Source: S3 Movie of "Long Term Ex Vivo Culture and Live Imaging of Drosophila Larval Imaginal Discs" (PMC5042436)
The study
The authors test a culture medium, Schneider's medium with serum, fly extract and a high insulin concentration, for keeping dissected Drosophila larval imaginal discs developing outside the animal, and film cell behaviour in wing, eye and antennal discs.

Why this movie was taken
It follows the cell cycle in a cultured antennal disc. An early third-instar ubi>Fucci eye-antennal disc was held in low-gelling agarose under medium at 25°C and imaged by confocal microscopy. Two nuclear reporters are used: GFP-E2F1(1-230), present in G1, G2 and M, and mRFP1-CycB(1-266), present in S, G2 and M. Green only means G1, magenta only means S, and both together (white) means G2 or M. Single panel. The printed clock (h:min:s) runs from 0:00:00 to 14:29:59; 88 frames, so about 10 min apart (the caption says 12 h, the main text 14.5 h). Scale bar 30 µm.

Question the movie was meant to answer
What do cells of the cultured antennal disc do in the cell cycle over time, do any divide, and does the mix of phases change or stay the same?

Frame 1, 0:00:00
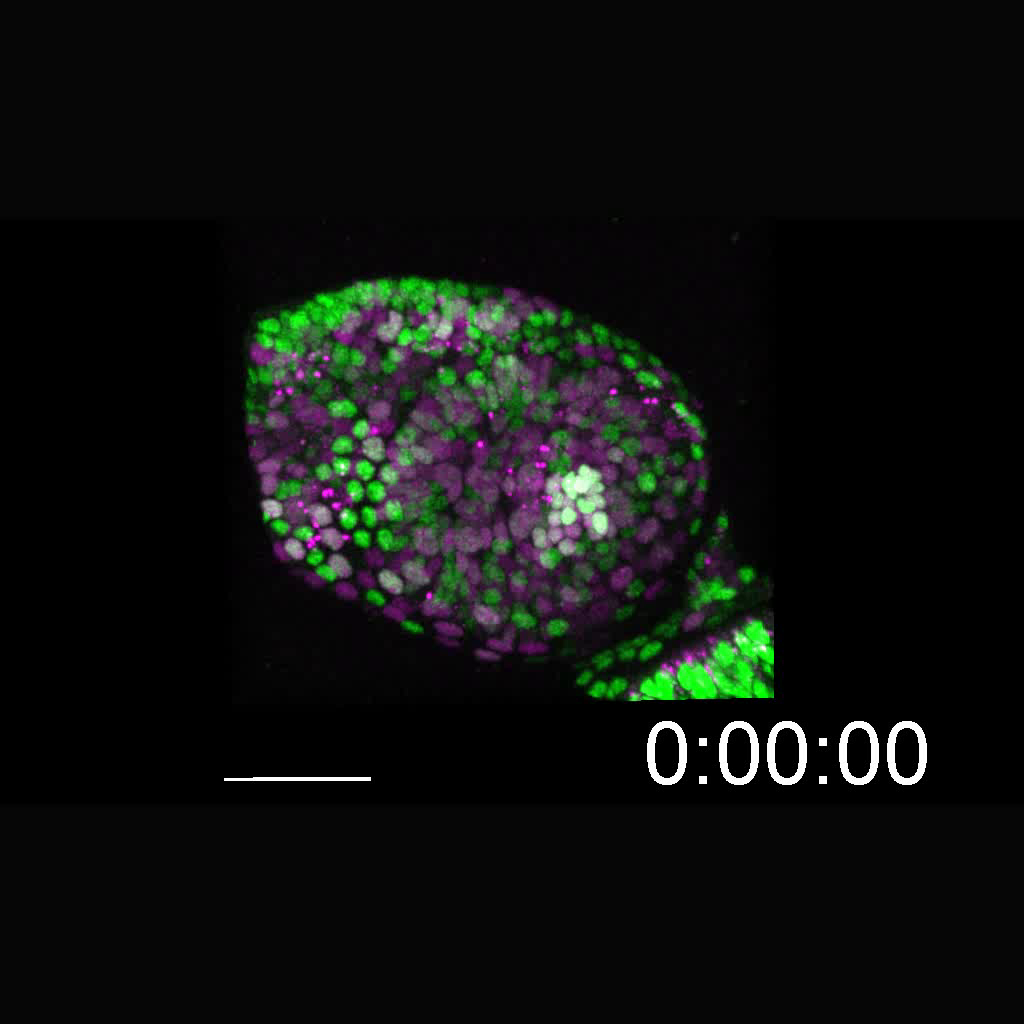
The antennal disc is an epithelial sac whose tightly packed cells proliferate through larval life and later build the adult antenna. Each nucleus reports its own cycle phase through two timed destruction systems: CRL4-Cdt2 removes GFP-E2F1 during S phase, and APC/C removes mRFP1-CycB from late mitosis through G1. A cycling cell should therefore go from GFP alone (G1) to RFP alone (S), then carry both (G2 and M) until division returns its daughters to GFP alone. The experiment asks whether this sequence continues outside the animal, where medium and insulin must replace the larva's nutrients and growth signals.

At the start the disc is asynchronous, with G1, S and G2/M nuclei intermingled, as expected of a growing epithelium. There is local bias, though: G1 nuclei crowd one margin and form a loose group inside the disc, S-phase nuclei fill much of the centre, and a compact cluster with strong signal from both reporters is in G2 or M, perhaps a locally coordinated or G2-held group. The adjoining tissue at the corner, probably eye disc, is mostly in G1. Small CycB-only puncta are too small to be S-phase nuclei and may be aggregates or dying-cell fragments. One frame cannot show whether any cell is advancing.

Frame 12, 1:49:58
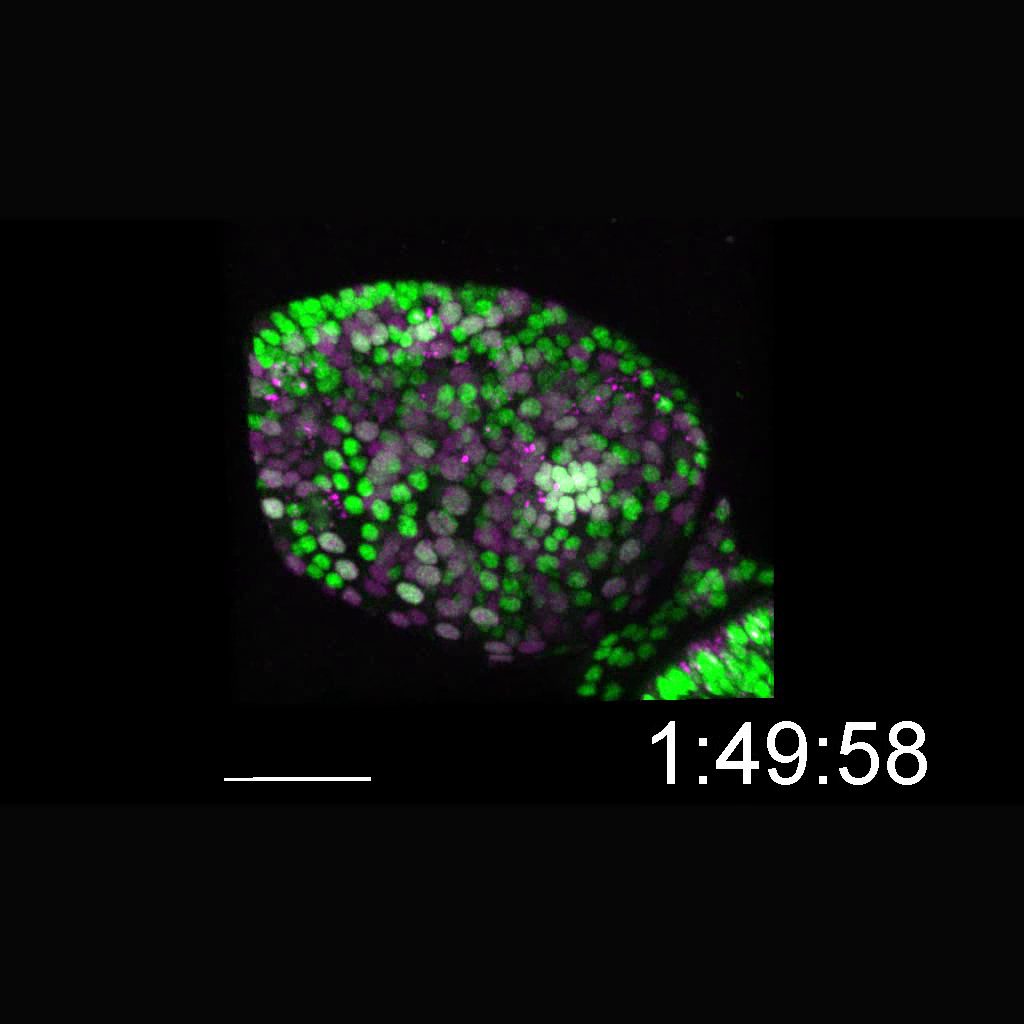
Cells in the cultured disc are dividing from the first hour. Near the margin beside the loose G1 group, and in the lower epithelium, large double-positive nuclei vanish between two images and leave a wide, faint haze carrying both reporters. The likely cause is nuclear-envelope breakdown, which lets the nuclear reporters spread through the rounded mitotic cell. Within about 10 to 20 minutes the CycB signal is gone from the haze, as expected when APC/C destroys it at mitotic exit, and two small GFP-E2F1-only nuclei condense in the same place. At least four such divisions finish in this interval, each taking about 30 minutes from breakdown to G1 daughters.

Other central and lower nuclei that carried mainly mRFP1-CycB gain GFP-E2F1, so cells are also passing from S into G2.

The double-positive cluster stays bright, but it is not uniformly held: one bright nucleus on its edge divides within the first 40 minutes and another just below it by about 1:20. The remaining members have carried both reporters for nearly two hours, far longer than these mitoses, so a G2 hold is likely for them. The loose G1 group persists.

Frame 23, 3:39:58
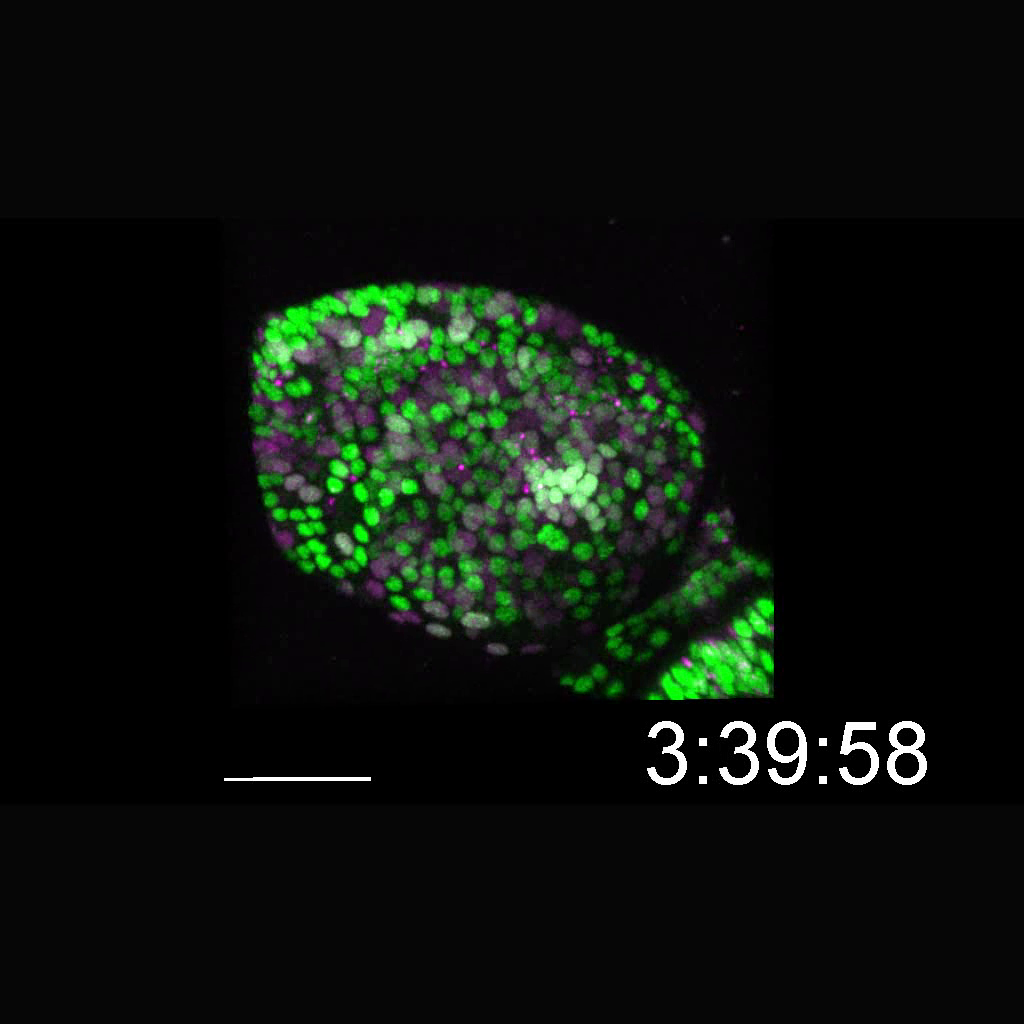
Division is now at its most frequent in the cultured disc, and G1 daughters are accumulating. At least eight large double-positive nuclei break down into a faint haze and reappear as two small G1 nuclei within about 30 minutes. Four of these divisions follow one another beside the loose G1 group, at about 1:40, 2:40, 3:10 and 3:30, and others occur in the lower central epithelium. They do not fire together, so the cells are cycling asynchronously. The CycB signal disappears from the haze just before the daughters form, which places APC/C activation at mitotic exit. One bright G2 nucleus still stands among the daughters at the end.

The daughters keep GFP-E2F1 alone and show no return to S so far, so they enlarge the G1 population beside the loose group. CycB-only nuclei have become much scarcer in the central and lower epithelium than at the start, because many cells have completed S phase and moved into G2 or on through division.

Most of the compact cluster still carries both reporters after more than three and a half hours. Its neighbours pass through mitosis in about half an hour, which strengthens the case for a G2 hold.

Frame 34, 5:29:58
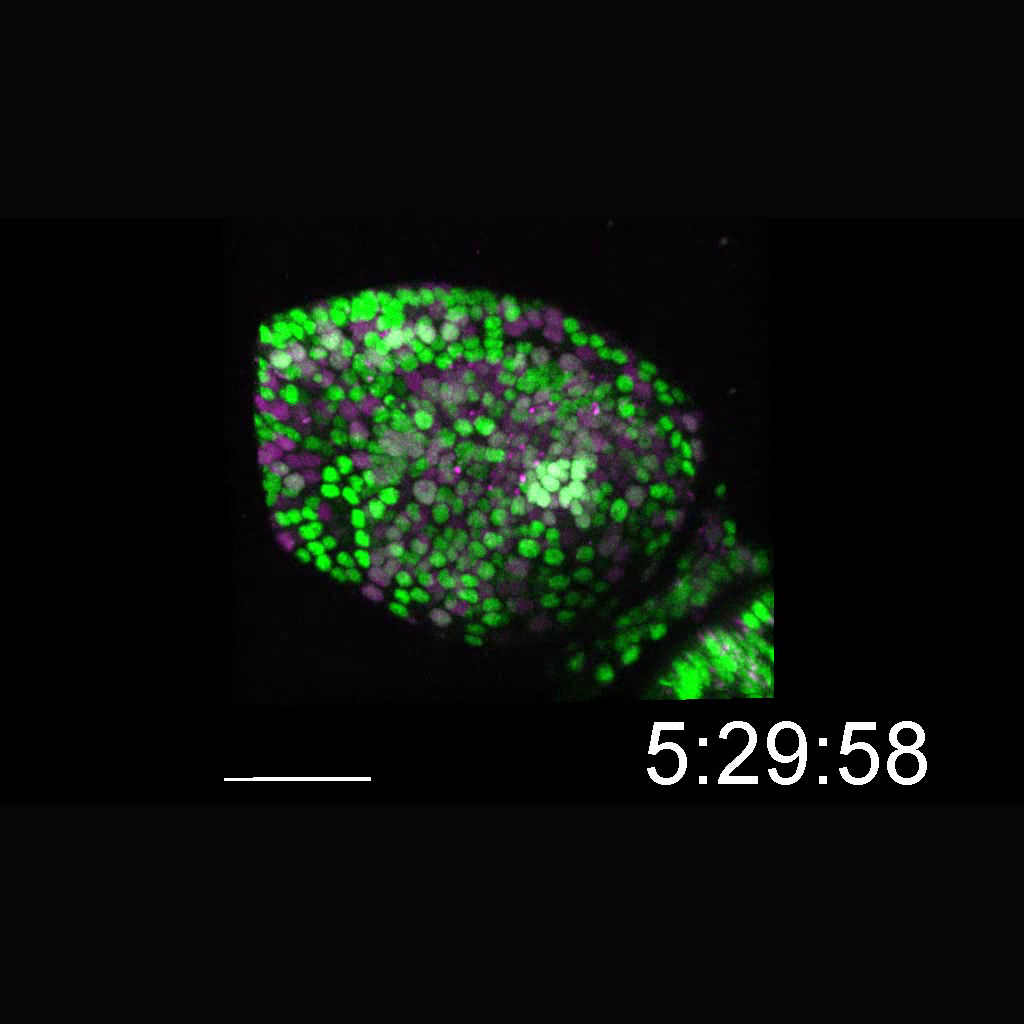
Cells of the cultured disc are still dividing, though less often. The double-positive nucleus beside the loose G1 group rounds into a faint haze at about 3:50, and by 4:10 two small G1 nuclei occupy its place. A neighbour on the side margin breaks down half an hour later. At the lower edge a flattened, probably peripodial, G2 nucleus does the same at about 4:50, leaving two thin, stacked G1 daughters by 5:10, so this covering layer proliferates as well as the columnar epithelium. At least four divisions can be followed in this interval. Other flattened G2 nuclei fade without leaving daughters and may have moved out of depth.

Daughters born beside the loose group since the first hour remain in G1 and have not entered S. Central cells form a broader patch carrying both reporters weakly, probably cells finishing S phase and rebuilding GFP-E2F1. CycB-only nuclei stay grouped along the side margin, and some keep this state for hours, so replication there is slow or paused.

The compact cluster remains double-positive after five and a half hours while G2 neighbours divide, which points to local control of the G2 hold.

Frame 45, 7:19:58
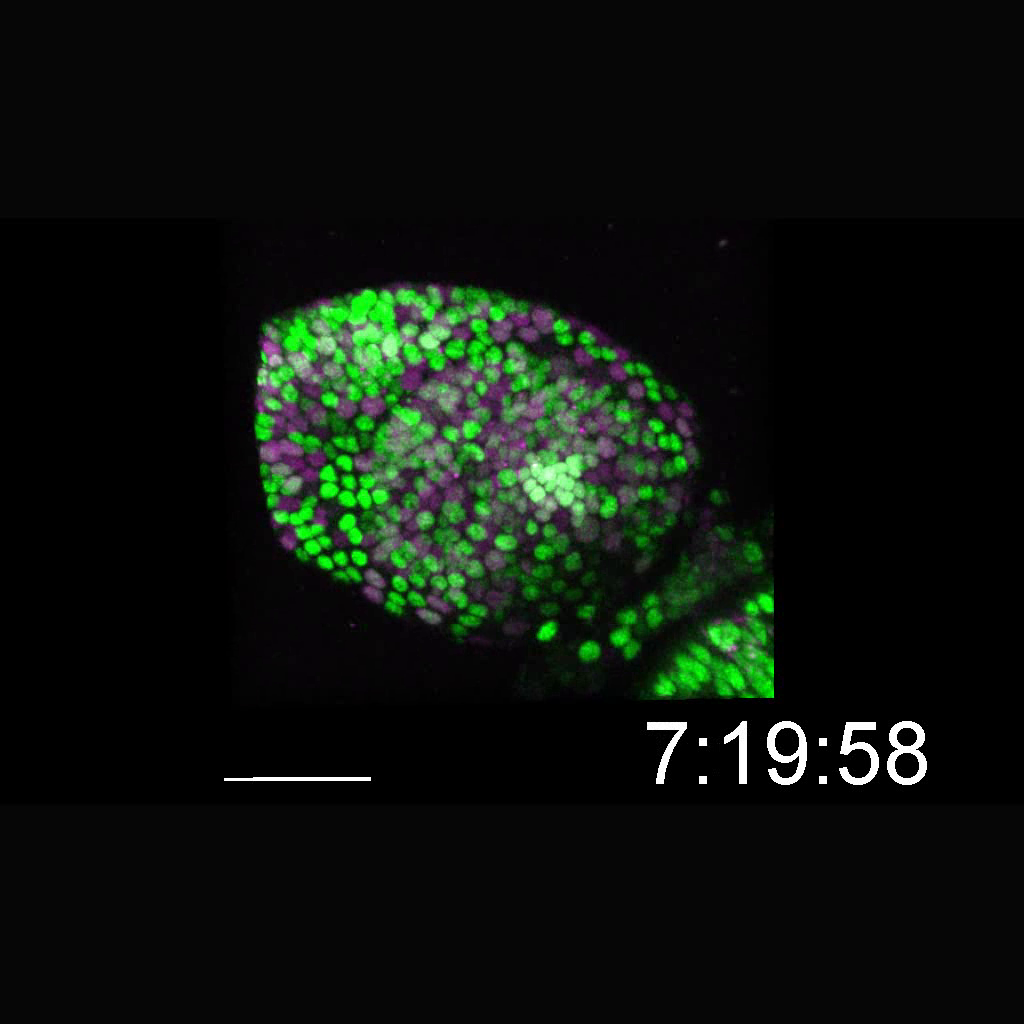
Division is becoming rare in the cultured disc, although cells are still in S phase. Only one or two mitoses can be followed in nearly two hours. One is in the upper epithelium, where a double-positive nucleus is lost at about 5:40 and small G1 nuclei take its place; another nucleus nearby has just dispersed into a haze at the end.

CycB-only nuclei become a little commoner in the centre and along the upper and distal margins. In the corner farthest from the eye disc, the bright G1 row breaks up into CycB-only and weakly double-positive nuclei. Some G1 cells have probably begun replication, which lets CRL4-Cdt2 destroy GFP-E2F1, but no single nucleus can be followed through that change and shifts in depth probably contribute. Daughters born beside the loose group hours ago remain in G1.

The loose G1 group draws together: its separated nuclei close into a compact patch without gaining CycB signal. These cells are therefore moving, or being moved by neighbours, while held in G1. The double-positive cluster also persists, further supporting a G2 hold.

The bright CycB-only puncta are now few, about a fifth of the starting number, perhaps because dying-cell fragments have been cleared.

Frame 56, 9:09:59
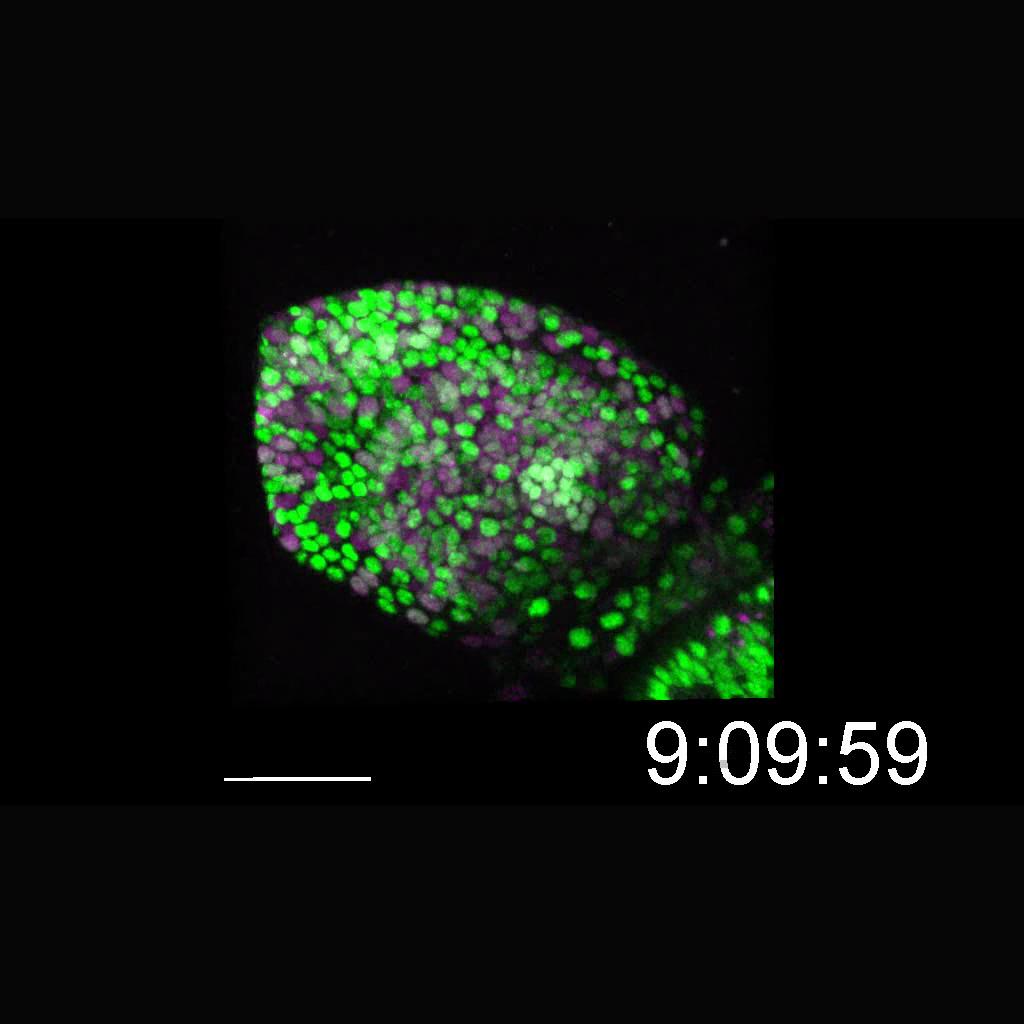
Cells of the cultured disc still finish S phase after nine hours, but mitosis has almost stopped and a few G1 cells begin to die. The clearest S-to-G2 passage is a nucleus on the side margin beside the loose G1 group. It carried CycB alone for several hours, then GFP-E2F1 roughly doubles between about 7:10 and 8:30 while its CycB signal stays high. The cell that entered mitosis just before this interval yields two faint G1 nuclei by about 7:40; I can follow no other division to its daughters.

An elongated nucleus beside the fold facing the eye disc carries both reporters throughout, brightens, then becomes irregular and loses its form at about 9:00. This may be mitosis or death, or a shift in depth, as no daughters follow.

The loose G1 group loses members near the end. Within about 20 minutes, two or three adjacent nuclei that had been smooth and bright turn irregular, shrink or break into GFP-E2F1-only fragments. This speed and shrinkage fit apoptosis better than a cell-cycle change. Their neighbours stay intact in G1.

The compact cluster keeps both reporters, and its nuclei become more separated, with no return to G1. The large G1 nuclei near the eye disc also gain no CycB signal.

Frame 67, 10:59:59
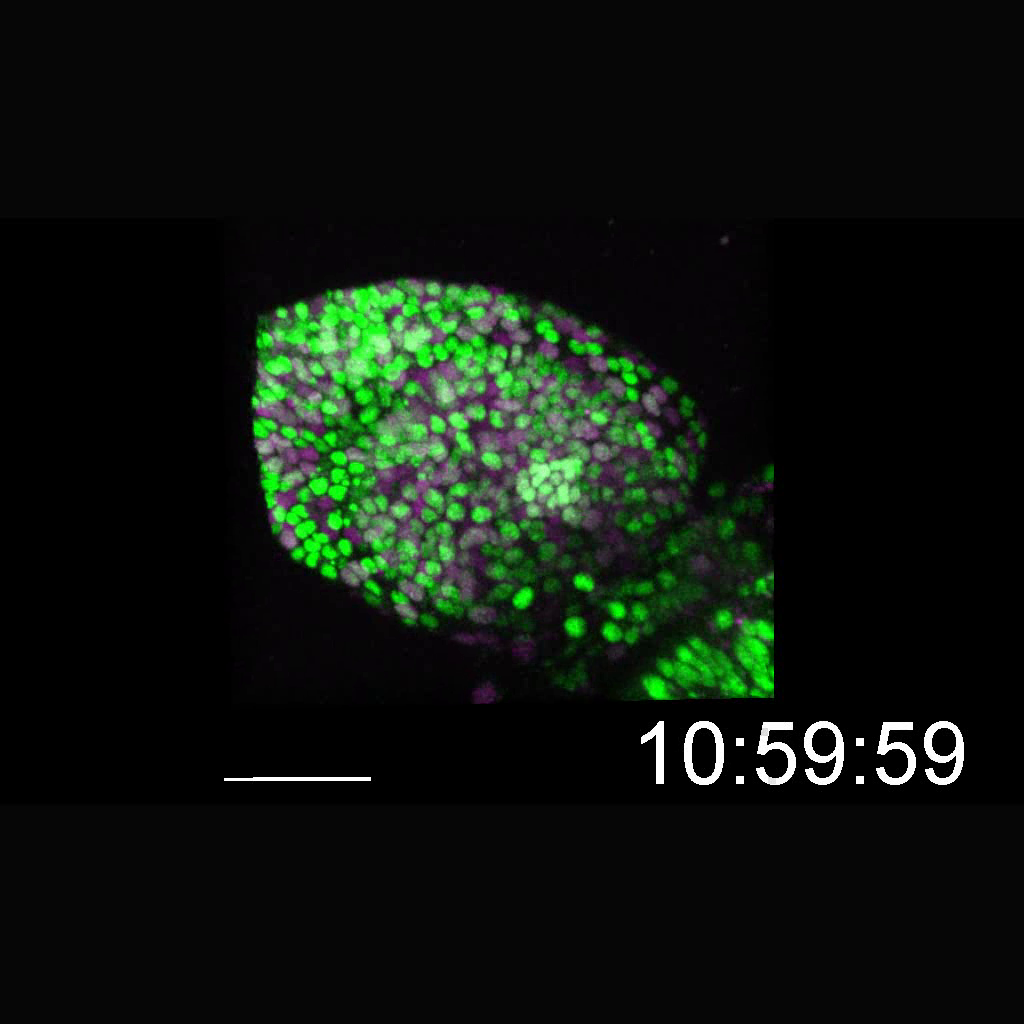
The loose G1 group in the cultured disc continues to lose cells, probably by apoptosis. Fragments of nuclei that collapsed around 9:00 remain as small, bright GFP-E2F1-only bodies, and at least one more intact nucleus beside them shrinks to a speck. Of about ten closely packed nuclei in the inner part of the group, roughly six are left. No double-positive stage or haze comes before the loss, so the specks are not daughters of a division. The fragments persist for more than an hour, which suggests slow clearance. Nuclei nearer the margin, including daughters of the early divisions, look intact and stay in G1.

Elsewhere cell-cycle progress is slow. Several CycB-rich nuclei along the side margin gain GFP-E2F1, as expected on entering G2, but those that arrived earlier simply remain double-positive. I find no nucleus that breaks down and leaves two daughters. Small G1 nuclei become commoner in the corner above, without a traceable division, so movement through depth may bring them into view.

The double-positive cluster is tightly packed again after eleven hours, so its earlier spreading was not dispersal. Its G2 hold continues.

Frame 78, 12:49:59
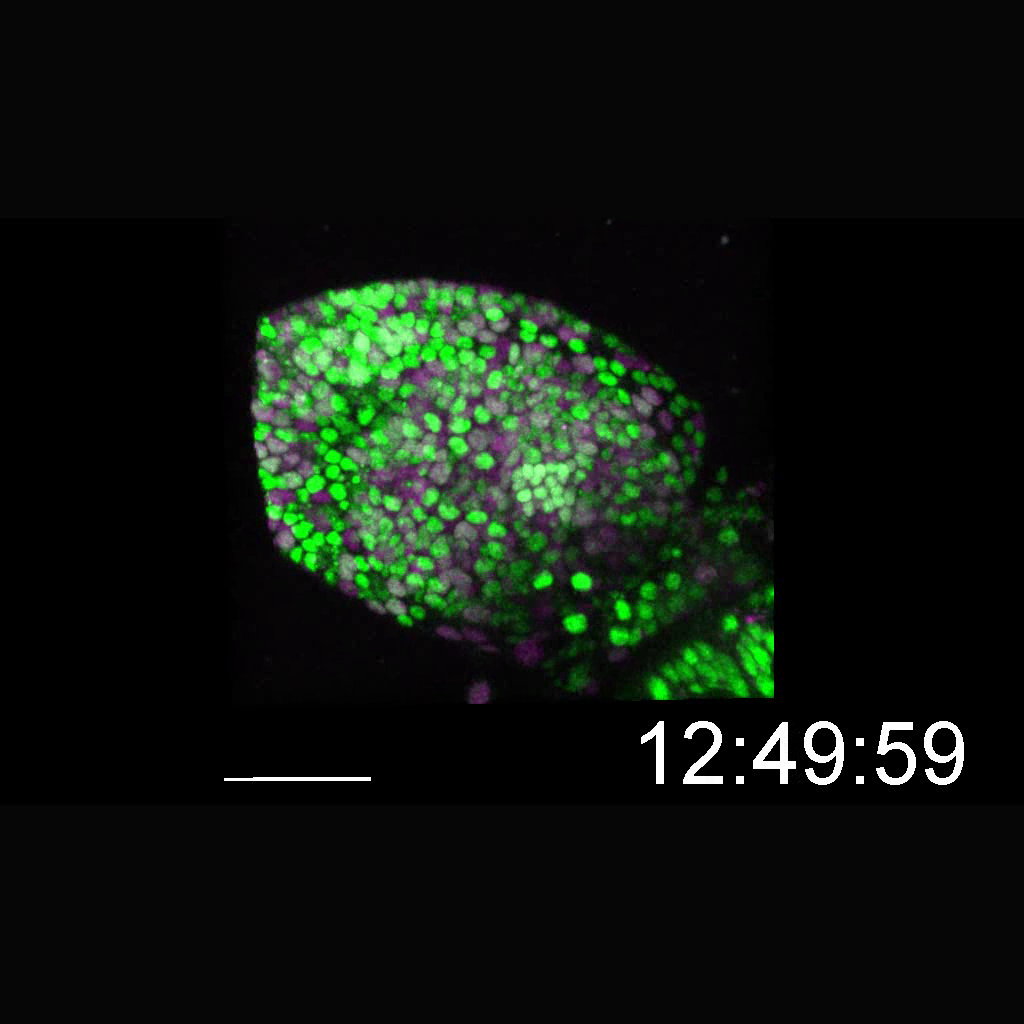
The cultured disc's cells are now mostly holding their phases after nearly thirteen hours. CycB-only nuclei become still scarcer along the side margin, while double-positive nuclei accumulate, so some cells finish S and enter G2 but do not go on to divide. A margin nucleus that gained GFP-E2F1 at about eight hours is still double-positive, whereas G2 nuclei in the same area divided readily in the first hours. I find no nuclear breakdown followed by paired G1 daughters. This points to a lengthened or stalled G2; stressed wing discs can extend G2 through JNK and loss of String (PMC6389326), but nothing here reports that pathway.

In the corner farthest from the eye disc, several bright G1 nuclei give way to small GFP-E2F1 bodies and weaker double-positive nuclei. Some may be dying or moving in depth; I cannot follow any of them into S phase. Specks also persist beside the loose G1 group, whose remaining nuclei are intact.

The compact cluster keeps both reporters, and its nuclei become more distinct without any joint return to G1. The large nuclei near the eye disc also stay in G1.

